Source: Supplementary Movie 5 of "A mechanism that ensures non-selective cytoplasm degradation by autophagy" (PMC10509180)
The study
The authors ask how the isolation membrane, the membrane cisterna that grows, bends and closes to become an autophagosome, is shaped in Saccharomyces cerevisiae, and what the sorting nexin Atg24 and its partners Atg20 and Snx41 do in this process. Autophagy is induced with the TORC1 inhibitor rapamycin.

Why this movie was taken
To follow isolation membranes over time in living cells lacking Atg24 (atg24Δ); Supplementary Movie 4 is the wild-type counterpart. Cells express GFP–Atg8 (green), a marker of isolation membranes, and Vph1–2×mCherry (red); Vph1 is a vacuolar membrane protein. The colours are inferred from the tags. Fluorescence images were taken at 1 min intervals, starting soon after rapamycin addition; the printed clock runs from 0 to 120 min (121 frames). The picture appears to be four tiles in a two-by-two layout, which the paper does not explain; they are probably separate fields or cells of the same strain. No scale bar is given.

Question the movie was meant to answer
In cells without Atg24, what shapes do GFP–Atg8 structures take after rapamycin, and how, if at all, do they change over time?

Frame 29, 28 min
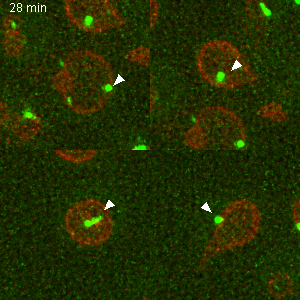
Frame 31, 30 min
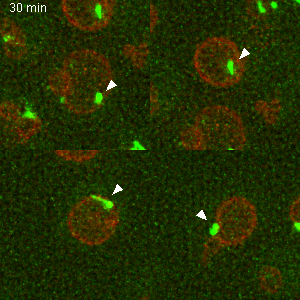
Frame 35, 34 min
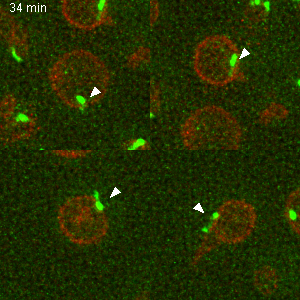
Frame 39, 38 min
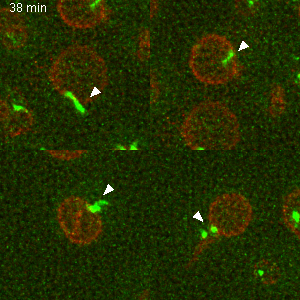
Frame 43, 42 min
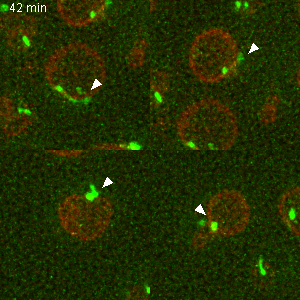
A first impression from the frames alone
Isolation membranes act as long, floppy, hinged sheets; they may be deflated narrow-mouthed sacs rather than membranes that cannot curve. Seen: rods swing about a rim-held end. They change between straight, arc and hook forms within one or two minutes (largest cell: rod at 38 min, arc at 41 min, straight at 45 min; lower-left cell: hook at 58 min, rod again by 59 min per the notes). Inference: reversible bending suggests membrane area was added without stable curvature. If loss of Atg24 narrows the mouth, cytosol might enter too poorly to inflate the sac, leaving a flat, flexible double sheet that looks like a rod edge-on. This differs from a tube or from a pure defect in bending. One optical plane cannot separate these, and turning could mimic bending.

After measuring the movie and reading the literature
Mutant autophagy membranes bend, but tubes already reported
In yeast lacking Atg24, at least two of the four marked autophagy membranes change between rod and curve within one to two minutes, but the source paper already shows these membranes as wavy tubes and already blames a narrow mouth and a shortage of large particles inside.

When yeast are given rapamycin, a membrane sac grows, rounds up and closes around cytoplasm. Without Atg24, this movie shows growing sacs as long rods. The first reader reported that rods in four cells swing and bend reversibly, and proposed collapsed, floppy flat sheets.

The evidence supports part of this. Two of the four marked rods bend beyond anything my straight-rod simulations gave, even with a bright head and a touching neighbour (99th percentile bow 0.126 of length). In the largest cell the bow rises from 0.04 at 38 min to about 0.2 at 39-41 min, then looks nearly straight. In the lower-left cell the rod is a hook at 58 min, straight at 59 and bent at 60. The isolated cell's rod is marginal, and the round-vacuole rod showed no swing that passed the criteria. Long objects were 109 of 264 object-frames here and 1 of 209 in wild type.

Whether this is true bending is less certain. Rod length along its curve was not constant during swings, so growth, tilt out of focus or segmentation contributes, and there is no depth information. One arc follows the vacuole rim in all four fitted frames, which suggests draping. That the vacuole causes the bend, or that the bright head in the lower two cells is an anchor, is inference.

The flat-sheet reading fares poorly. The paper's serial-section electron microscopy calls these membranes 'tubular and waving', and the panels show closed, filled outlines. I saw no broad face-on sheet, a weak test; widths in this movie cannot decide.

The narrow-mouth idea is the paper's own model: Fig. 5g and the osmotic calculation have large particles excluded and the sac squeezed into a tube. The reader's version, cytosol in general failing to enter, is too strong, because Pgk1-GFP is taken up normally.

The nearest known paper is the source itself. What I did not find there is the minute-scale change between straight and curved; its model is axisymmetric and at equilibrium. Related work discusses phagophore fluctuations and mammalian finger-like phagophores. Flexible thin tubes are physically unsurprising.

Judgement: observation partly confirmed; narrow-mouth mechanism already published and untested by this movie; sheet geometry not supported. Fast 3D imaging with the vacuole marked would separate bending from turning.

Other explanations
1. Mostly rigid, curved or tilted tube turning in depth: about 20% as the sole cause. For: no z data, contour length changes during swings, abrupt vacuole outline changes at 57-59 min. Against: straight-hook-straight-bent in successive minutes needs awkward turns; a pure turn about the chord should keep the chord, which also changed (29 to 33-38 px).

2. Flat collapsed double sheet seen edge-on (first reader): about 8%. For: thin rods, mid-width 3.25-4.25 px. Against: published EM outlines are closed, filled, tubular or elliptical; no object exceeded 16.8 px in its short dimension, and the widest viewed were hooks or merged objects (weak, ribbons could be missed).

3. Bright head, neighbours or broken segmentation imitating bending: about 7% for all cases, more for marginal ones. A merged neighbour alone gave bow above 0.10 in 6.7% of straight synthetic rods, so 0.10-0.13 values are not firm.

4. Cytosol in general enters too poorly: against, since Pgk1-GFP is taken up and degraded normally while RibH-GFP and ribosomes are not.

5. Pixel noise alone: rejected.

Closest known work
PMC10509180 (source, opened) is nearest: same rods, tubes called 'waving', narrow mouth, osmotic under-filling. Left as new: only the minute-scale change between straight and curved in 2 of 4 arrowed rods, and one arc lying along the vacuole.

PMC10762205 (passages read): shapes of cup-like phagophores and their fluctuations; nothing on Atg24 or long bending tubes in the passages read.

PMC11135841 (passages read): mammalian finger-like phagophores that survey cytoplasm; different organism and origin.

PMC6899017 (search abstract only): Vac8 tethers the assembly site to the vacuole.

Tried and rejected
First straight-rod null: too lenient; replaced by nulls with a bright head and a merged neighbour, which demoted two rods to marginal. First wild-type comparison (37.5% of 357 against 0.3% of 297) counted overlapping tiles twice and used different frame ranges; replaced. Contour conservation as proof of bending: failed. Rod width as a sheet test: blur-limited, no scale bar. Face-on sheet search: none, weak negative. Intensity over time: green clipped. Fits at 43-46 min in the largest cell: broken or merged. Vacuole circle fits are approximate. Eight searches found no paper on bending dynamics of atg24Δ membranes, in the openly licensed literature only.

